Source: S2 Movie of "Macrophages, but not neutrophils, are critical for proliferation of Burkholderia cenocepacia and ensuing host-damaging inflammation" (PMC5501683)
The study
The authors inject bacteria of the Burkholderia cepacia complex into living, transparent zebrafish embryos, into the blood or under the skin, and study what macrophages and neutrophils do during the infection.

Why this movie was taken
It is one of two films of subcutaneous injection, used to watch neutrophils near bacteria lodged in tissue. An anaesthetised mpx:GFP embryo was injected over a somite at 50 hours post fertilisation with live Burkholderia stabilis. Green: GFP in neutrophils. Red: DsRed made by the bacteria. Macrophages are not labelled. Single panel; each frame is a confocal standard deviation projection of 19 planes, 2 µm apart. 85 frames, 90 s apart, about 128 min. The caption gives the period as 20 to 148 min after injection but also says imaging began at 10 min, so the exact start is unsure. Arrows, arrowheads and numbers in some frames were added by the authors. No scale is given for the movie.

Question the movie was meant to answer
How do neutrophils behave over time, in position, shape and movement, around bacteria injected under the skin, and where are the bacteria relative to them?

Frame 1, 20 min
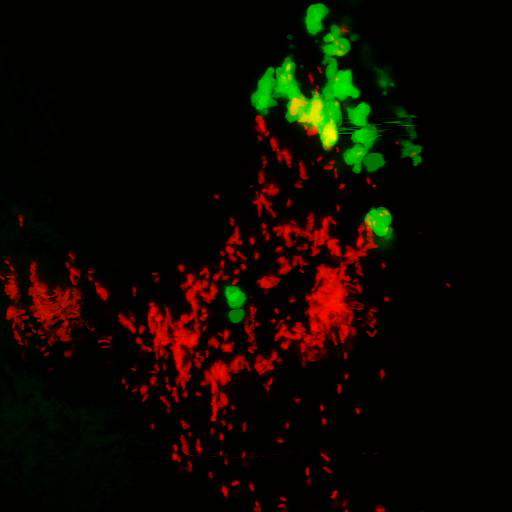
Neutrophils have already reached the injected bacteria, but most are gathered at one end of the infected tissue rather than spread through it. In this embryo the myeloperoxidase (mpx) promoter drives GFP in neutrophils, and live *B. stabilis* makes DsRed. From other work, zebrafish neutrophils crawl toward damage signals and bacterial products within minutes, and they take up bacteria lying on tissue surfaces far better than those floating in fluid. Injection over a somite leaves bacteria lodged in tissue, so the film tests whether neutrophils spread into the deposit, engulf bacteria and stay mobile. The needle wound may also attract them, and unlabelled macrophages could be present unseen.

The bacteria lie as single rods and dense patches, most with no neutrophil touching them. A dozen or so neutrophils crowd together, and several overlap strong DsRed signal, suggesting that they have already taken up many bacteria, although a projection cannot separate bacteria inside a cell from those above or below it. Beside a dense patch, a rounded, lobed neutrophil carries small DsRed specks, probably an early meal. Deeper among the bacteria, two small rounded GFP bodies, either two cells or one cell in two parts, show no obvious bacterial load. One frame cannot show who is moving.

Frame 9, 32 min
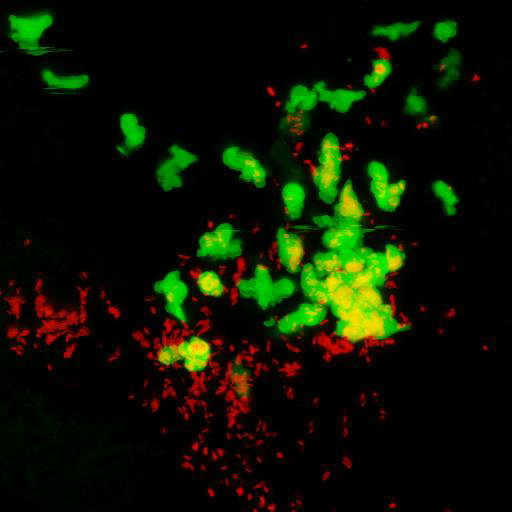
The neutrophils leave their starting cluster and sweep through the upper deposit, apparently taking up bacteria as they crawl. Few free rods remain behind them, and many cells now contain DsRed specks or larger masses, so engulfment explains the loss better than bacteria simply being hidden beneath neutrophils. The front reaches the edge of the nearest dense patch by about 25 to 28 min, then neutrophils pile onto it. By 32 min they cover most of it, with free bacteria left along the far edge.

This convergence resembles the swarming known from other work, in which neutrophils recruit one another with leukotriene B4; bacterial products alone could also draw them. Other neutrophils, mostly without DsRed, enter from the side, probably new recruits. Cells are stretched, branched or lobed, and even loaded ones keep moving.

The two GFP bodies seen deep in the deposit separated by 22 min, so they were probably two cells; one quickly gained DsRed. The distant patch still has no neutrophils, so recruitment remains uneven.

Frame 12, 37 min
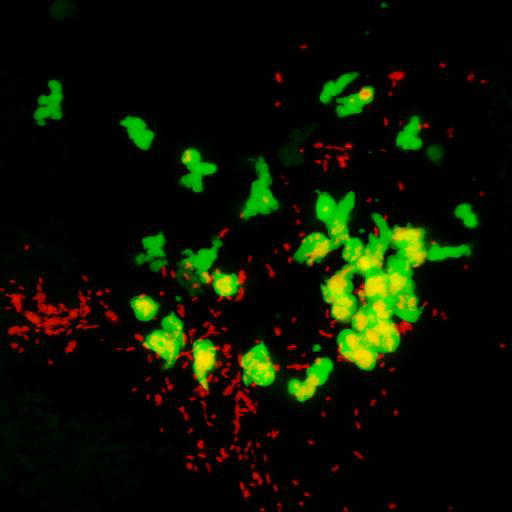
The neutrophils finish most of the nearest dense patch, and their tight pile then loosens. By 34 min they cover the free bacteria left along its far edge, and few rods remain there afterward. From 35 min gaps open, revealing rounded, lobed neutrophils packed with DsRed, with a few rods still between them. The load staying with individual cells as they separate strengthens the case for engulfment. With little left to eat, the local attractant has probably fallen; swarms can also limit themselves, as mouse neutrophils do by desensitising their chemoattractant receptors.

Meanwhile, several loaded neutrophils come to line the near margin of the scattered bacteria, so feeding shifts toward fresh targets, while slender, lightly loaded cells remain behind.

One faintly GFP-positive cell carries distinct rods from the rear toward the deposit. The rods travel with it, so they are inside or attached. It could be a deeper neutrophil or a weakly labelled macrophage. The distant patch remains uncontacted.

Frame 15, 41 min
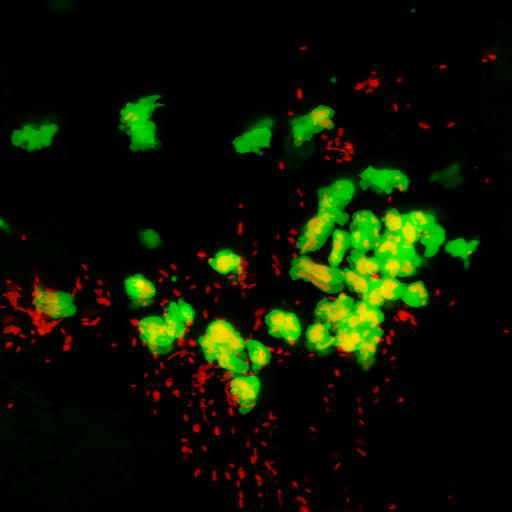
A neutrophil now reaches the distant patch, ending its isolation. It is a lobed, almost DsRed-free recruit that came in from the side and crawled steadily down to the gap between the two deposits by 37 min. It crosses that gap, meets the patch edge at about 38 to 40 min, then advances at roughly half its approach speed as it spreads over the rods. The slowing suggests it has begun to feed while crawling. DsRed already overlaps it, though some rods may only lie above or below it. One scout could begin a second swarm if it signals to others, but none has followed yet.

Elsewhere, loaded neutrophils push into the scattered bacteria, where a few now bunch together and one leads deeper. The large cluster opens further, and at its near side a heavily loaded cell stretches out toward free rods, its DsRed mass elongating with it. A full load therefore does not stop these cells from moving or changing shape.

The faint rod-carrier moves toward the loaded cells at the margin and can no longer be distinguished at 41 min.

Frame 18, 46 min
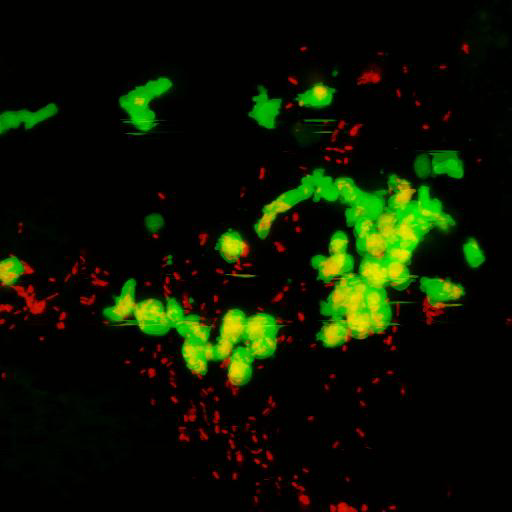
The large neutrophil cluster draws together again instead of continuing to disperse, then sends cells back out, so pulling together and loosening seem to alternate. Its gaps close by 44 min; at 46 min a curved stream of touching cells extends from it, led by a long, thin neutrophil with DsRed along its length. Renewed signalling between neutrophils is a possible cause. The stretched, loaded cell noted at 41 min did not break away; it apparently retracted or rejoined the pile.

At the cluster's far side, a neutrophil contacts a leftover bacterial clump at 44 min and by 46 min lies detached from the pile against it, covering only part, perhaps feeding.

The scout crosses the distant patch to the edge of view, still crawling at about half its approach speed. It now carries a clear DsRed load, which supports uptake on the move, but it leaves most rods behind and no swarm follows. Among the scattered bacteria, loaded neutrophils join into a band, but its leader does not advance. Another small patch remains largely untouched although a neutrophil was beside it, so proximity alone does not ensure uptake.

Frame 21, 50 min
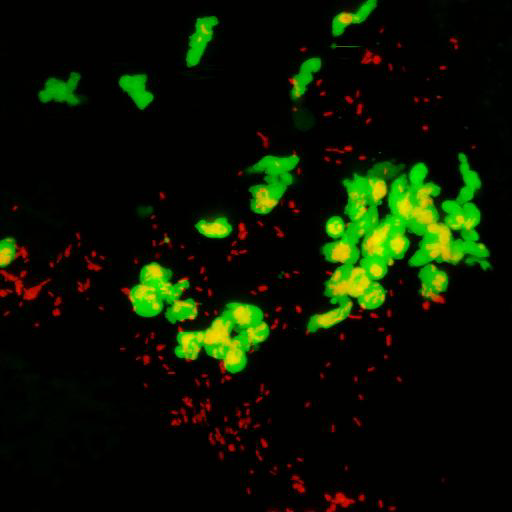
The neutrophils disperse again, but as small touching groups rather than as independent cells. The curved stream breaks by 47 min; its loaded leader separates, then a lightly loaded follower stretches out and meets it by 50 min. Gaps reopen within the large cluster, and a rounded, loaded cell at its margin elongates outward. Lightly loaded cells join its far side, so recruitment overlaps with dispersal. This turnover fits brief, local signals between cells, though the movie cannot identify them.

The band among the scattered bacteria splits into two compact clusters. Its slender tip cell draws back, and the rods ahead stay free. Beyond them, tissue drift brings a further bacterial deposit into view, with no neutrophil on it.

Uptake remains selective. Less than half of the leftover clump is still exposed beside its neutrophil, which fits feeding although part may only be covered; yet another loaded cell backs away from nearby rods and a third crawls past the small untouched patch. Partial satiation is possible, or those rods may lie at another depth. More than half of the distant patch also persists beside the scout.

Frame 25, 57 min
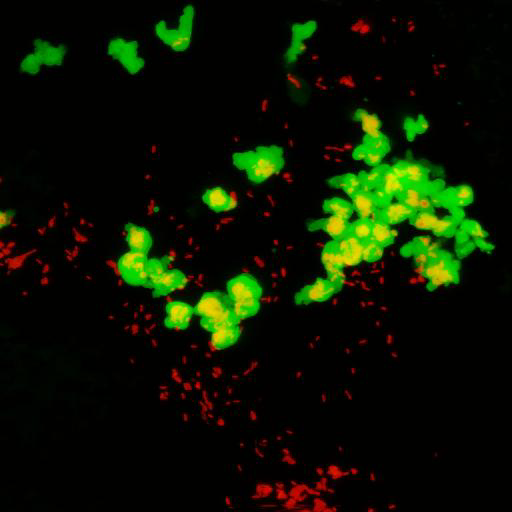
The loaded neutrophils stay active but mostly rearrange in place, and the two clusters among the scattered bacteria stop advancing. Cells and rods drift together across the field, so only movement relative to the rods counts. One cluster closes its central gap as its cells press together, while rods just ahead stay free. Adhesion between cells, or a local attractant, may be holding them there.

At the large cluster's margin, a loaded cell extends a broad lobe by 52 min, then shortens it without leaving. The elongated cell beside it rounds up by 54 min and stretches again by 57 min, so these cells probe without committing to travel. On the opposite side, a loaded pair pushes outward from 54 min. More neutrophils gather around the leftover clump, part of which persists.

A solitary loaded neutrophil closes on a group of rods, touches them by about 54 min and partly overlaps them by 57 min, probably starting uptake. Heavy loading therefore does not abolish feeding.

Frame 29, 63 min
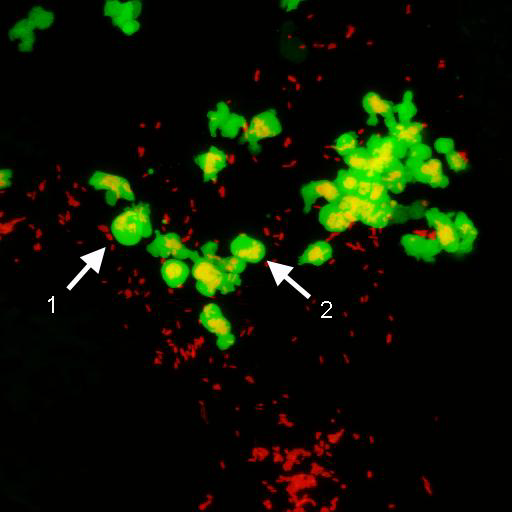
Loaded neutrophils start to break away from their clusters again, ending the pause among the scattered bacteria. At the leading tip of the second cluster, a cell packed with DsRed stretches toward the free rods at 61 min and is separate by 63 min. It gains ground relative to those rods, so clustering was a temporary hold. In the neighbouring cluster, an upper loaded cell elongates and leaves, while cells bridge the gap between the two clusters. The two arrowed neutrophils do not travel. Neutrophil 1 has been a large, smooth sphere since about 52 min, whereas neutrophil 2 is angular until 61 min and rounds up by 63 min. Both are heavily loaded, but so is the cell that leaves, so load alone does not set shape or movement.

The large cluster opens at 58 min, then packs tightly again by 60 to 61 min. Its loaded outlier loses contact by 58 min and shortens without travelling far, perhaps because competing signals pull it both ways.

A lobed, loaded body nearby sends out thin processes, then resolves into a lightly loaded cell beside a loaded one. The solitary neutrophil noted at 57 min still has rods beside it, so that contact did not clearly lead to uptake.

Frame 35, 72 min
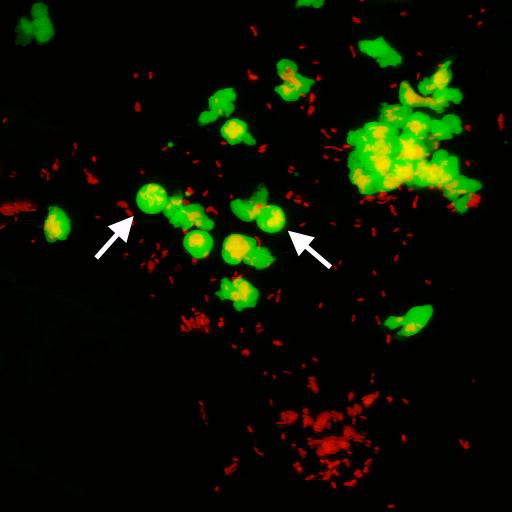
The loaded neutrophils now divide into cells that crawl and cells that have settled. Neutrophil 1 stays the sphere it already was while the neighbour overlapping its side pulls clear, and neutrophil 2 is spherical too. Both are full of DsRed, yet rods beside them stay free. Such loss of front and rear for many minutes suggests halted migration, perhaps from a heavy meal or early damage; retained GFP argues against lysis so far. In contrast, a loaded cell crawls past neutrophil 1 toward rods at the deposit's edge. Another, with little DsRed, leaves the leftover clump at 64 min and heads into the open tissue near the further deposit that drifted into view at about 48 min. That deposit is now fully in view and still has no neutrophils.

The large cluster stretches toward the smaller groups at 66 to 67 min, meets its loaded outlier, then pulls back with it into a compact pile by 70 to 72 min. The leftover clump persists.

The breakaway cell noted at 63 min gains almost no further ground. Ahead of it, scattered rods draw into a tight group without GFP, possibly inside an unlabelled macrophage, although tissue shift could contribute.

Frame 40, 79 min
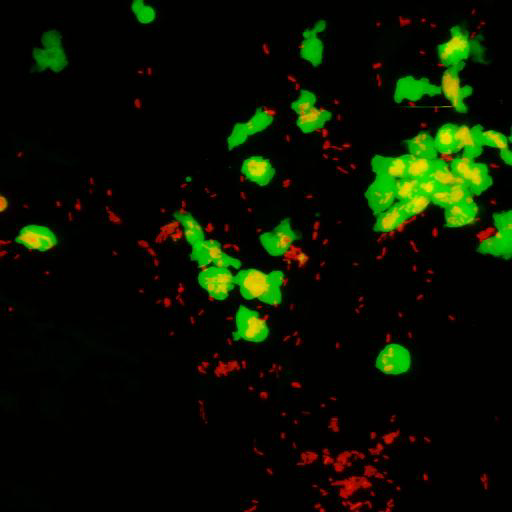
Neutrophils 1 and 2 burst between 72 and 73 min. Their GFP vanishes within one 90 s interval while their DsRed bacteria stay in place as naked clumps, and a faint GFP haze surrounds both sites before fading. Spilled cytoplasm fits lytic death better than apoptosis, bleaching or cells leaving focus, and the rods left behind strongly support earlier engulfment. Rounding came well before rupture, by about 20 min in neutrophil 1 and 10 min in neutrophil 2, so these cells may have been failing long before their membranes gave way. In wounded zebrafish, early swarm neutrophils also round up, and later release cytoplasm and chromatin violently (PMC8298094). Pyroptosis, necroptosis or NET-forming death are possible; the film cannot choose, or explain why both burst so nearly together.

The clumps remain compact through 79 min, perhaps held by phagosome remnants or chromatin. Retained DsRed does not prove the bacteria are alive. Adjacent neutrophils stay beside them without clearly clearing them.

The lightly loaded neutrophil nearer the further deposit also rounds up by 76 min but keeps its GFP, so rounding does not require a heavy load. The large cluster loosens again and sheds loaded cells.

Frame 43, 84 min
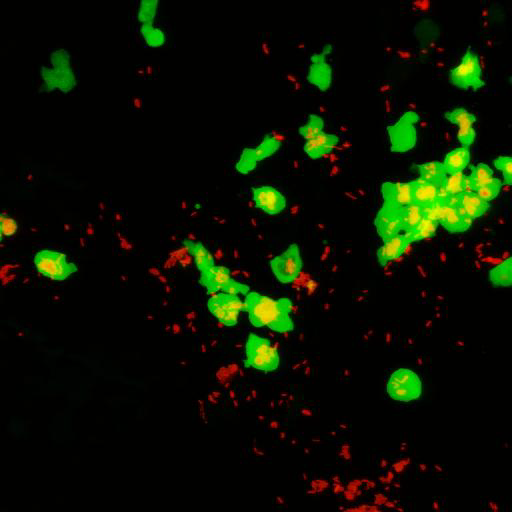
No further neutrophil visibly bursts, so the double lysis does not spread at once to the cells around it. The isolated neutrophil near the further deposit, round since 76 min, keeps its GFP and drifts with the rods beside it, so rounding need not lead to rupture within minutes. Both naked clumps persist. The neutrophil touching one now shows weak GFP around its DsRed, perhaps a roomy vacuole, but clear removal of the debris is not visible.

The large cluster changes shape again: a loaded cell on its far side stretches outward at 81 min and is back in a compact pile by 84 min. A loaded neighbour leaves its partner and meets the cluster, while a DsRed-free cell pulls away. The leftover clump's neutrophils withdraw, exposing rods.

The GFP-free rod group tightens into a rounded mass as nearby rods drift past. This strengthens the case for an unlabelled phagocyte, probably a macrophage, though some single rods also stay put, perhaps in another tissue layer.

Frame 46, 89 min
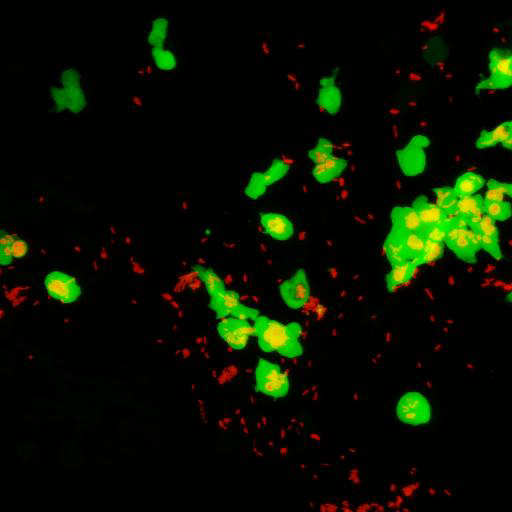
The large neutrophil cluster opens and tightens once more, while two heavily loaded cells near it crawl away, so full cells still choose different courses. At 86 min a loaded group at the cluster's far side hangs on by a thin bridge, exposing bacteria in the gap, and another loaded cell stretches outward toward free rods. By 89 min both are back against the pile, though small gaps remain. The neighbour that met the cluster at 84 min detaches with a long tail, then shortens as it moves off; the loaded cell above it also gains ground. Competing signals or adhesion between cells could explain the repeated returns.

Most other neutrophils only drift with the tissue. No further burst is visible; the round cell keeps its shape and GFP, and both naked clumps persist.

The GFP-free rod group stays level with other stationary rods as the neutrophil layer slides past. Its apparent motion is therefore weaker evidence for a crawling phagocyte than I suggested at 84 min, though a macrophage remains possible.

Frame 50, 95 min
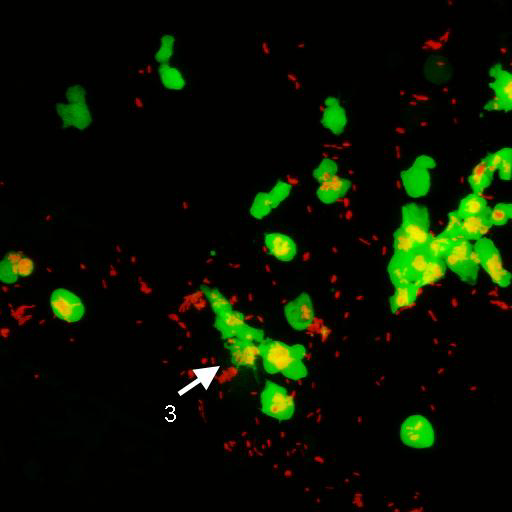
Neutrophil 3 begins to burst between 93 and 95 min, about 20 min after neutrophils 1 and 2. It is still a smooth, rounded cell packed with DsRed at 93 min; one frame later its outline is ragged, its GFP area has shrunk, its bacteria stand out, and a faint GFP haze spreads beside it. Leakage of cytoplasm through a failing membrane fits best, making this probably a third lytic death, caught partway, though some remaining GFP could belong to an overlapping neighbour. The cell touched other neutrophils and lay near a naked clump, so debris or bacterial products could have contributed, but its own load is an equally plausible trigger. Its heavily loaded neighbours and the isolated round neutrophil remain intact.

Meanwhile the large cluster loosens. A broad lobe with little DsRed pushes out from 93 min, and a loaded cell at the far side elongates and largely separates by 95 min. A loaded neighbour that had crawled off stretches back almost to contact, so departures remain reversible.

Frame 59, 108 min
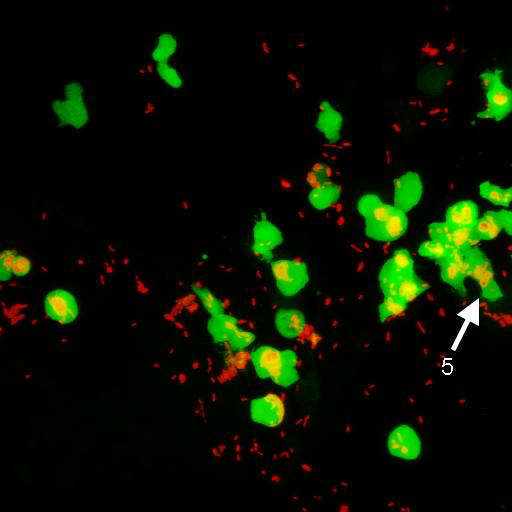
Neutrophil 4 clears the cytoplasm from its bacteria-filled end without bursting. At first it looks like a touching pair, but the two lobes have moved as one body for many minutes. From 96 min the upper lobe dims, and by 99 min its DsRed bacteria sit in a rounded ring around a centre with little GFP, while the lower lobe stays bright. The whole body loses only about a tenth of its GFP by 105 min and no haze spreads from it, so membrane rupture is unlikely. A single neutrophil whose bacteria lie in a large, swelling vacuole fits best; two cells, one leaking slowly, remain possible. Neutrophil 3 ends as a nearly GFP-free clump, confirming its death.

Neutrophil 5, in the large cluster, now shows its bacteria more strongly against weaker GFP, possibly the start of another death, but it still has substantial GFP.

The cluster breaks into smaller groups: loaded cells move out by 99 to 102 min and meet the DsRed-free neighbour, and another loaded group separates by 108 min. Elsewhere, a lightly loaded neutrophil crawls up to a loaded one, so migration continues among deaths. The isolated round cell remains intact.

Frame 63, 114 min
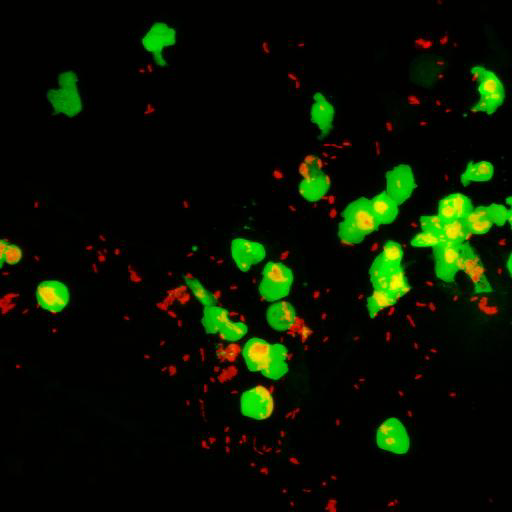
Neutrophil 5 is now leaking its cytoplasm, and more slowly than the cells that burst before it. Its GFP fades over several frames while its DsRed bacteria stay put and stand out, and by 114 min a faint GFP haze spreads into the tissue beside it. The cell keeps a stretched, angular outline instead of rounding first, so rounding is not a required prelude to lysis. Gradual membrane permeabilisation would explain this, perhaps with adhesion to neighbours or tissue holding its shape. Those neighbours, some heavily loaded, stay bright.

Elsewhere neutrophils keep moving. In a touching trio, one loaded cell slides around the other until their DsRed masses separate and the three form a chain. A lightly loaded cell draws in its thin process, pulls off its loaded neighbour, and leaves tiny GFP specks behind, probably shed cytoplasm. The dumbbell-shaped, DsRed-free body far from the deposit condenses into one lobe with a tail, perhaps a single cell retracting its rear. The isolated round cell and neutrophil 3's debris persist. Neutrophil 4 grows slightly brighter overall around its bacteria-filled lobe, so it is not draining away.

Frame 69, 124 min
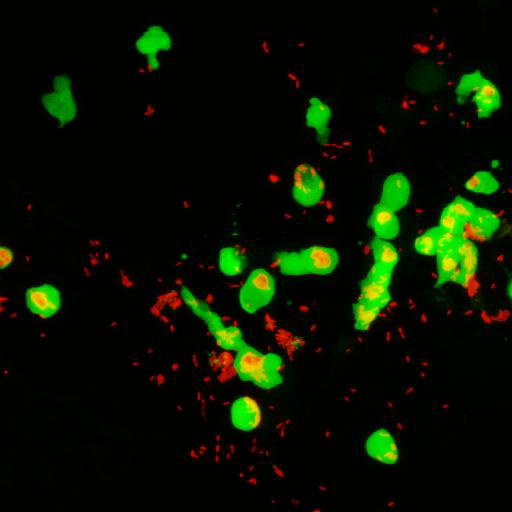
Two more neutrophils lyse, and their deaths are abrupt, unlike the slow leak of neutrophil 5. An unnumbered, rounded cell touching a naked clump, already dimmer than its neighbours at 114 min, loses its GFP by 116 min, leaving a small DsRed clump where it stood. Neutrophil 6, inside the large cluster, loses its GFP between 121 and 122 min, and its bacteria stand bare among bright, intact cells. Neutrophil 5 also ends as a bare clump. Lysis thus returns engulfed bacteria to the tissue, though whether they are alive is unknown.

Neutrophil 4 recovers instead. Its two lobes draw together, its bright cytoplasm spreads back around the bacteria-lined dim centre, and by 120 to 124 min its total GFP is back to the level before the lobe dimmed. That return favours one living cell with a large bacterial vacuole, although a partner engulfing the other lobe cannot be excluded in projection.

Survivors still migrate: a heavily loaded cell leaves its chain by 118 to 119 min, then elongates from 121 min with its DsRed mass at one end, probably the rear. Its former companions link with the loaded group beside them.

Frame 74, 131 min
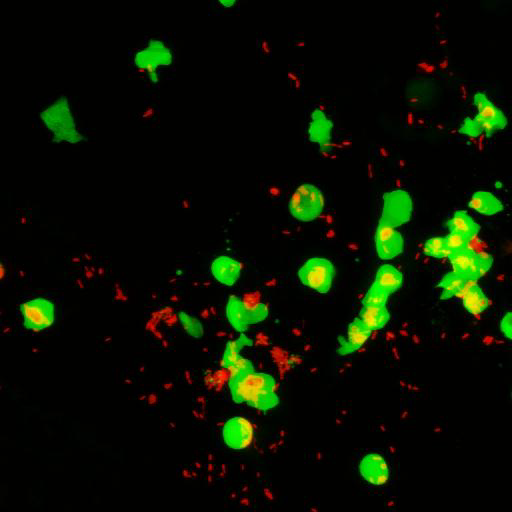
A heavily loaded neutrophil releases its bacteria, apparently without dying. Its compact DsRed mass lies inside the GFP through 128 min, reaches the edge by 130 min and by 131 min sits bare in a notch of the GFP-positive body. About nine tenths of the local GFP remains and no haze appears, so a survivor expelling its meal fits better than a burst. Macrophages can expel a swallowed fungus and stay intact (PMC3430864); whether neutrophils do this here is a guess. Lysis of one of two overlapping cells is less likely but cannot be excluded in projection.

Close by, a slender GFP-positive strand breaks from its loaded neighbour at 125 min. It shortens and dims, so it is probably a shed fragment or a small leaking cell.

Neutrophil 4 becomes a single round cell, with its DsRed bacteria still lining a dim centre within the outline. In the large cluster, a loaded cell slides across neutrophil 5's former clump.

The cell that was elongated at 124 min rounds up by 125 min toward its DsRed end, so the opposite lobe was a tail or a failed protrusion, contrary to my reading of the DsRed end as the rear.

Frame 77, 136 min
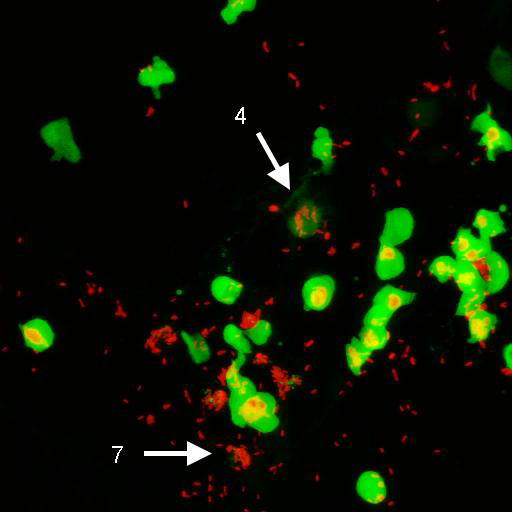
Two more neutrophils lyse, both abruptly. Neutrophil 4, still bright and round at 134 min, loses much of its GFP in one interval and by 136 min is a faint shell with a wispy trail around its DsRed bacteria. Here haze and a collapse of total GFP come together, unlike the dimming of one lobe at 96 to 99 min, so this is probably its actual death. If the dim centre was a vacuole, the cell held its bacteria there for more than half an hour before failing. Neutrophil 7 stays bright until 134 min, when it grows a point and faint strands, then loses its GFP within one interval, leaving a bare clump.

In the cluster nearby, a neutrophil throws out a curved arm at 133 min and wraps a bare clump by 134 min, probably attempting uptake. A loaded cell in the chain extends toward that cluster, then retracts.

The GFP body beside the clump freed at 131 min draws into two lobes or parts into two cells, but stays bright, so its cytoplasm is still intact. The slender strand stretches and shortens again, so it is more likely a small cell than the inert fragment I suggested.

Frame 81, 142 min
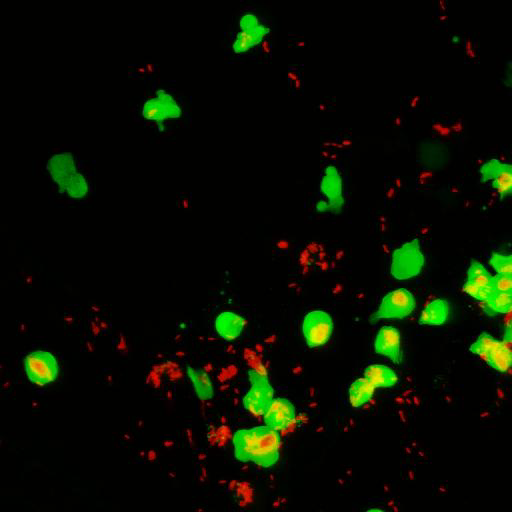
Neutrophil 4 completes its lysis, and no other neutrophil visibly bursts. The remaining GFP shell vanishes by 137 min; the rods then lie bare in a loose ring with only GFP specks, so its bacteria are back in the tissue.

Meanwhile the surviving loaded neutrophils let go of one another. The touching pair thins to a bridge at 137 min and separates by 139 min, the loaded partner trailing a tail. The chain retracts its point and breaks; its upper part draws into one body, then resolves at 140 min into a lightly loaded cell heading toward the neighbouring cluster and a loaded one trailing toward the remaining pair. Weaker adhesion or fading local signals could explain this.

The curved neutrophil opens away from the bare clump, still GFP-free at 140 min, so that attempt at uptake probably failed. Another neutrophil begins at 139 min to push onto the clump left by neutrophil 2, and by 142 min less than half of it is still exposed, so debris is not ignored. The two GFP lobes beside the clump freed at 131 min rejoin by 137 min, which fits one cell that expelled its bacteria and survived.

